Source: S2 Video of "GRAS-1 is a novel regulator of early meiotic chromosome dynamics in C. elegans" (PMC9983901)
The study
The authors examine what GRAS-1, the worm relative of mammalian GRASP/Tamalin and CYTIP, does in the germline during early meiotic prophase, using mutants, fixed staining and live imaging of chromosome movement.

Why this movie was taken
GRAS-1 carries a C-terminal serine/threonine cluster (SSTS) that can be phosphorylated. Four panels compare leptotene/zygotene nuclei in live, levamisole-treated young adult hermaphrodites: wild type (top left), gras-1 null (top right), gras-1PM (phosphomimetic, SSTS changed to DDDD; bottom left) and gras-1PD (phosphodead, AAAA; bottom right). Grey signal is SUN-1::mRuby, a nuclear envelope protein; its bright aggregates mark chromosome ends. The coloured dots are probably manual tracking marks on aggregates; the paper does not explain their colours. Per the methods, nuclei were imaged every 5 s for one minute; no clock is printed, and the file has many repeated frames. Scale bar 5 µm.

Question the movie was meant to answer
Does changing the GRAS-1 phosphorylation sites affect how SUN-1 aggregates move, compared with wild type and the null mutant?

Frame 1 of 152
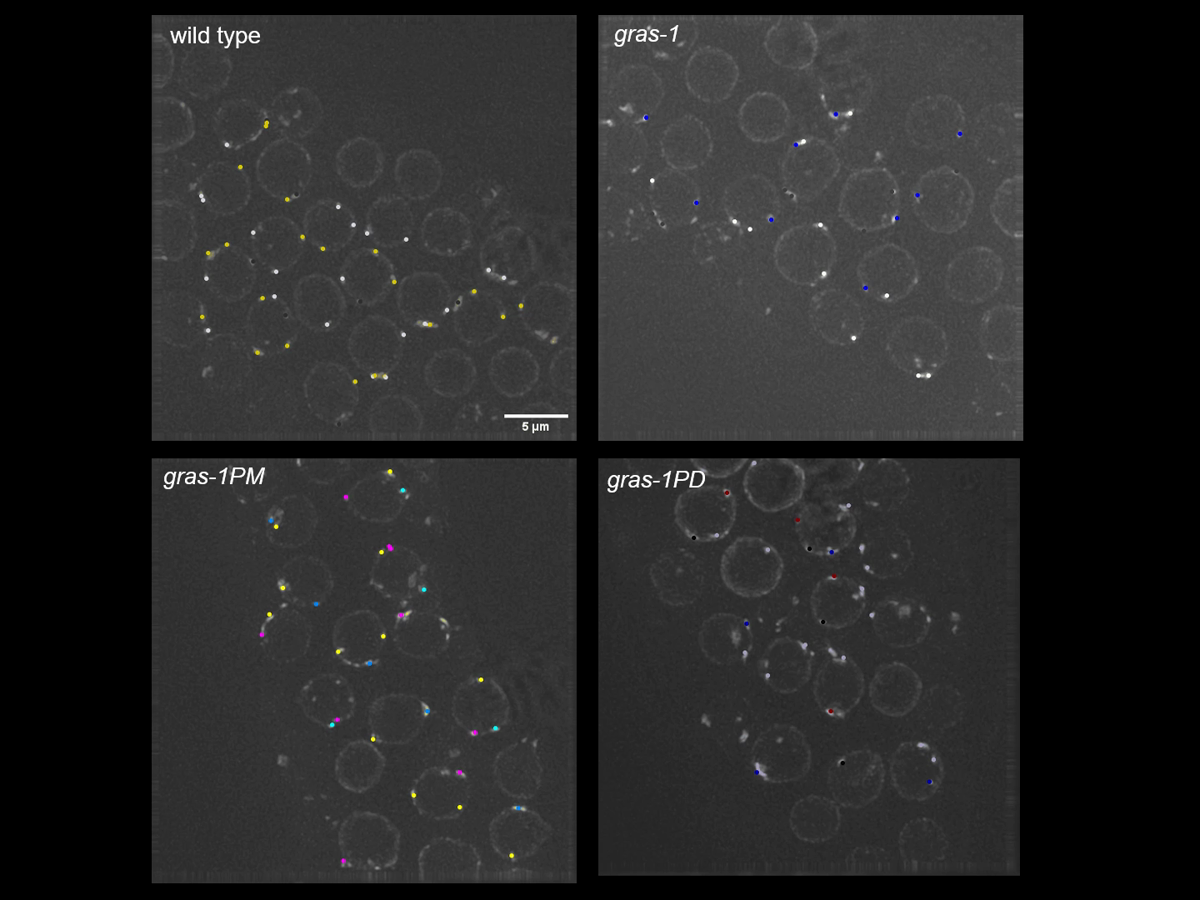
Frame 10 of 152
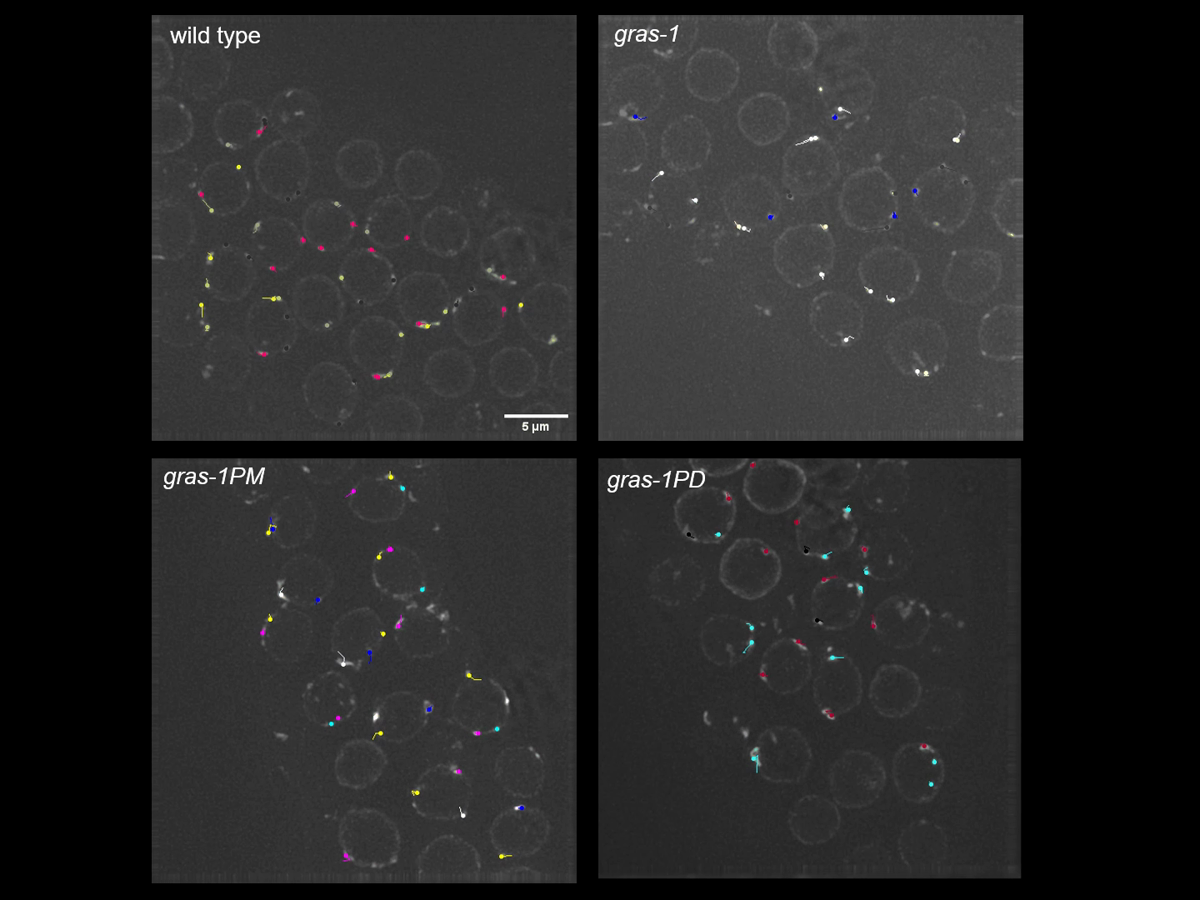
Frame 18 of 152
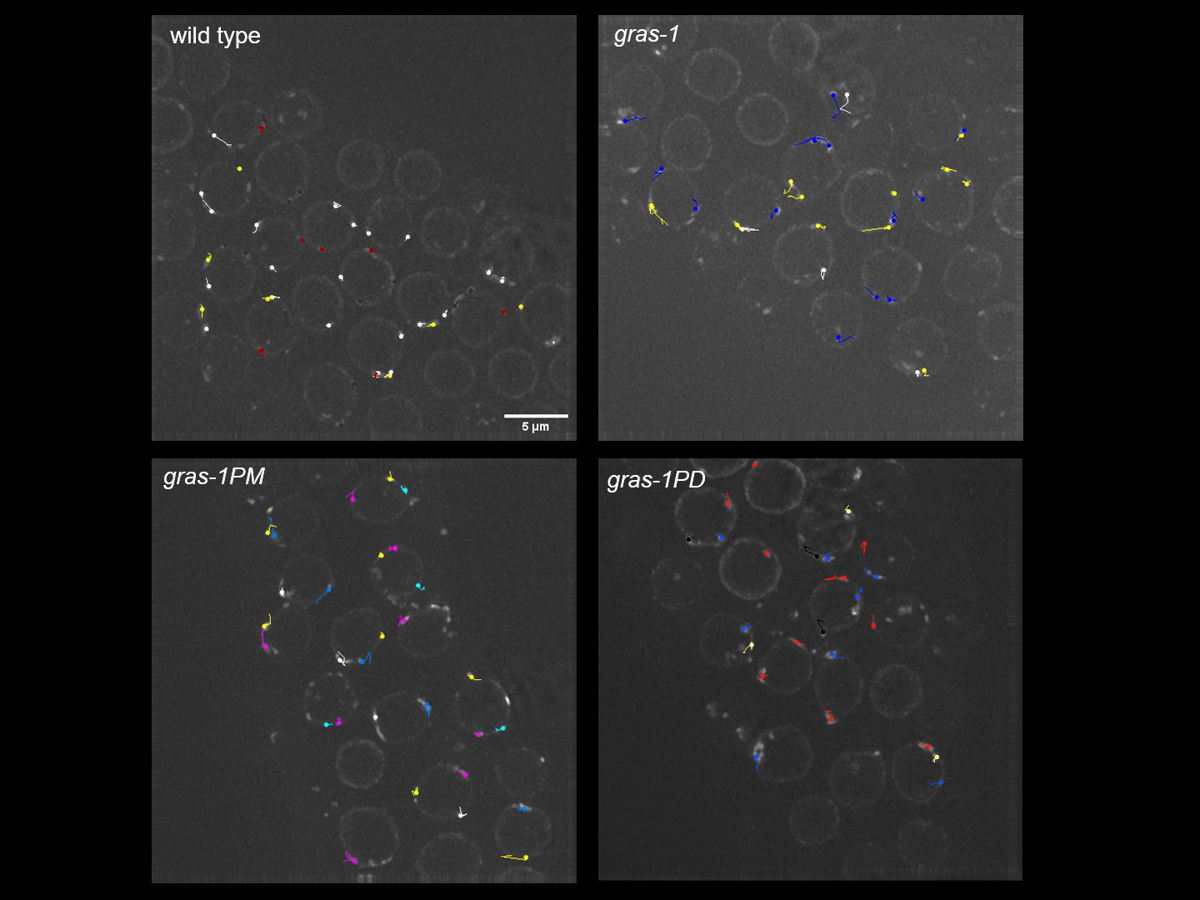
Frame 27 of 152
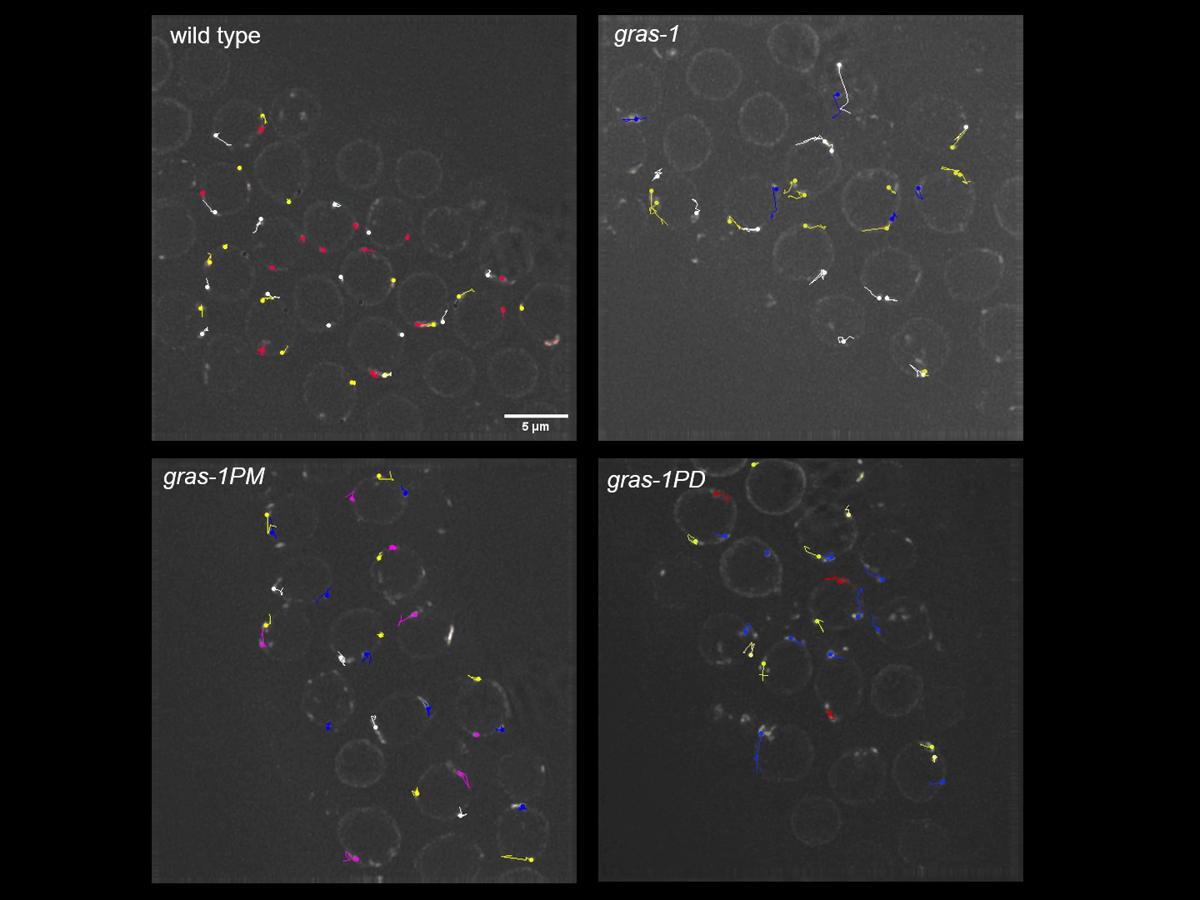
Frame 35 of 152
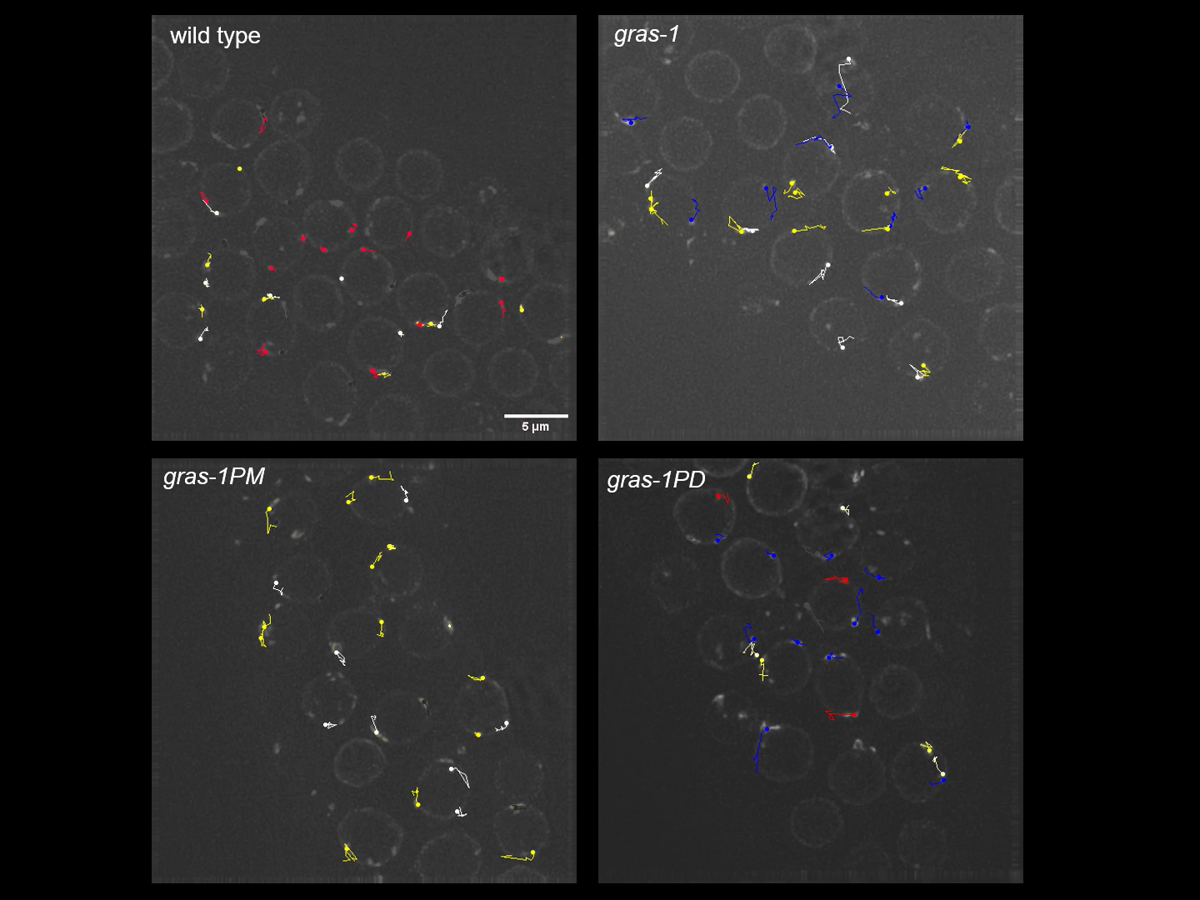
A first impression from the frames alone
Opposite charge changes in the SSTS cluster both give a few long runs among mostly short paths. Seen: by frames 52-53 most PM and PD paths are short, but a few run about 2-3.5 µm, longer than the longest clear wild-type shifts; the null has long paths more often. Inference: a simple on/off phosphoswitch predicts that DDDD and AAAA act in opposite directions, so two similar intermediate patterns suggest three options. GRAS-1 may need to cycle between states, the serines and threonines may matter in themselves (for example the cluster may be a binding tail), or both edits may lower protein level. The mixture suggests each end is either restrained or released, rather than all ends moving slightly faster. The movie cannot separate these options.

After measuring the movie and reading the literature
Both phosphosite mutants look intermediate, but pooled data disagree
In one field each, chromosome ends in both phosphorylation-site mutants cover more ground than in wild type, but most of the tracked ends do so rather than a few, and the paper's pooled data from many germlines put the phosphomimetic mutant at wild-type speed.

During early meiosis dynein pulls worm chromosome ends along the nuclear envelope and GRAS-1 restrains them. The first reader saw that opposite edits of the GRAS-1 phosphorylation cluster, DDDD (PM) and AAAA (PD), both gave a few long runs among mostly short paths, and asked whether a simple phosphoswitch can be right. This movie has one field per genotype, so it cannot answer for worms in general.

The long runs are there. The clip is one 60 s pass, looped. Trails over 2 µm number 0 of 48 in wild type, 3 of 18 in PM, 6 of 20 in PD and 12 of 25 in the null; medians are 0.69, 1.47, 1.59 and 1.92 µm. The runs lie in several nuclei, and the difference holds with nucleus-sized groups as units. Drift and vanishing trails do not create it. In the second movie wild type is again short, with 2 of 25 trails over 2 µm, and the null long, with 11 of 26.

The description needs changing. Only 1 of 18 PM and 4 of 20 PD trails are under 1 µm, against about two thirds in wild type. A wild-type-like majority with a few released ends would keep a median near 0.85 µm, which is not seen. A formal two-population test had too little power to decide. Two of the three longest PM runs are jump-like, one a hop to an already separate blob, but PM stays above wild type without them.

The paper removes the main premise. Over 9-13 gonads PD is intermediate (65 nm/s) between wild type (51) and null (73), while PM equals wild type (53, p=0.087). PM and PD differ there in the direction a phosphoswitch predicts. In this movie the PM field is faster than wild type (60 vs 43 nm/s), unlike the pooled data. The likeliest account is a graded loss of restraint in PD and an unusually lively PM field; that the field is unrepresentative is inference, and tracking jumps alone do not explain it.

Against this reading, PM exceeds both wild-type fields, PM and PD are indistinguishable here, PM embryonic lethality is raised (Fig 5D), and PM steps lean towards being straighter, though not clearly (p=0.16). A persistence defect in PM therefore stays possible. I found no PM or PD protein levels in the paper, so cycling, a binding tail and reduced protein are untested. The nearest opened work beyond the source concerns SUN-1 phosphosites, where the nonphosphorylatable form still moves normally. Reach and turning per gonad, from the authors' existing tracks, would settle what remains.

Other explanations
1. PM is a weak partial-loss allele whose defect shows in reach or persistence more than in mean speed; about 22%. For: PM lethality between wild type and null; extent doubled here; cosine and straightness lean that way. Against: straightness p=0.16; speed is raised too in this field; pooled speed is normal.
2. GRAS-1 must cycle, or the serines/threonines matter in themselves, or both edits lower protein level; together about 10%. For: PM and PD alike in this movie (extent p=0.75, speed p=0.33), and both have raised embryonic lethality. Against: pooled speeds separate them, 53 vs 65 nm/s. Protein level and location of PM and PD were not found in the paper: untested.
3. Two populations, restrained and released; about 5%. For: a few conspicuous trails. Against: the median is doubled. The BIC test has little power, so this is not excluded.
4. Survivorship, drift or time base as the whole cause; under 5%. Drift is largest in PM but at most 0.31 µm against a median difference of 0.78 µm.

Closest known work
Nearest: PMC9983901 (source; opened): same alleles and movie; PD intermediate, PM like wild type, processive plus short movements. Left as new: only that in this single PM field trails are about twice as long as in wild type.
PMC3591285 (opened, passages): SUN-1 phosphosite mutants; nonphosphorylatable sun-1(allA) aggregates keep wild-type-like movement in the transition zone, and alanine and glutamate lines both have no or only subtle fertility defects. Same: opposite substitutions, little difference in basic outcomes. Differs: protein, and no shared intermediate movement phenotype.
PMC2991264 (opened, passages): wild-type aggregates have a long-tailed speed distribution and fuse and split often. Same: a long tail is normal. Differs: no GRAS-1.
PMC5920155 (opened, passages): nonphosphorylatable lamin slows aggregates; opposite direction, other protein.
PMC3039676 (search only, not opened): alanine and aspartate both reduce function in an unrelated protein.
Searches in checks showed no other GRAS-1 phosphosite study.

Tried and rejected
A first dot detector found almost nothing. Forward dot linking broke most tracks and under-read speed (wild type 29 nm/s vs 51 in the paper). Seeded backward tracking gave ordering and size closer to the paper (43/60/70/76 vs 51/53/65/73 nm/s), but only 5-22 tracks per panel were followed through all 12 steps. Colour-component extents merged touching trails, so extents were read by hand. BIC and shape comparison as evidence against two populations: withdrawn as weak after simulation. The idea that tracking jumps explain the PM difference: rejected. Near-black trails (about 3 in PD, 2 in PM) and a few new purple marks in PD were not scored. Raw aggregates could not be measured free of marks because the dots cover them.

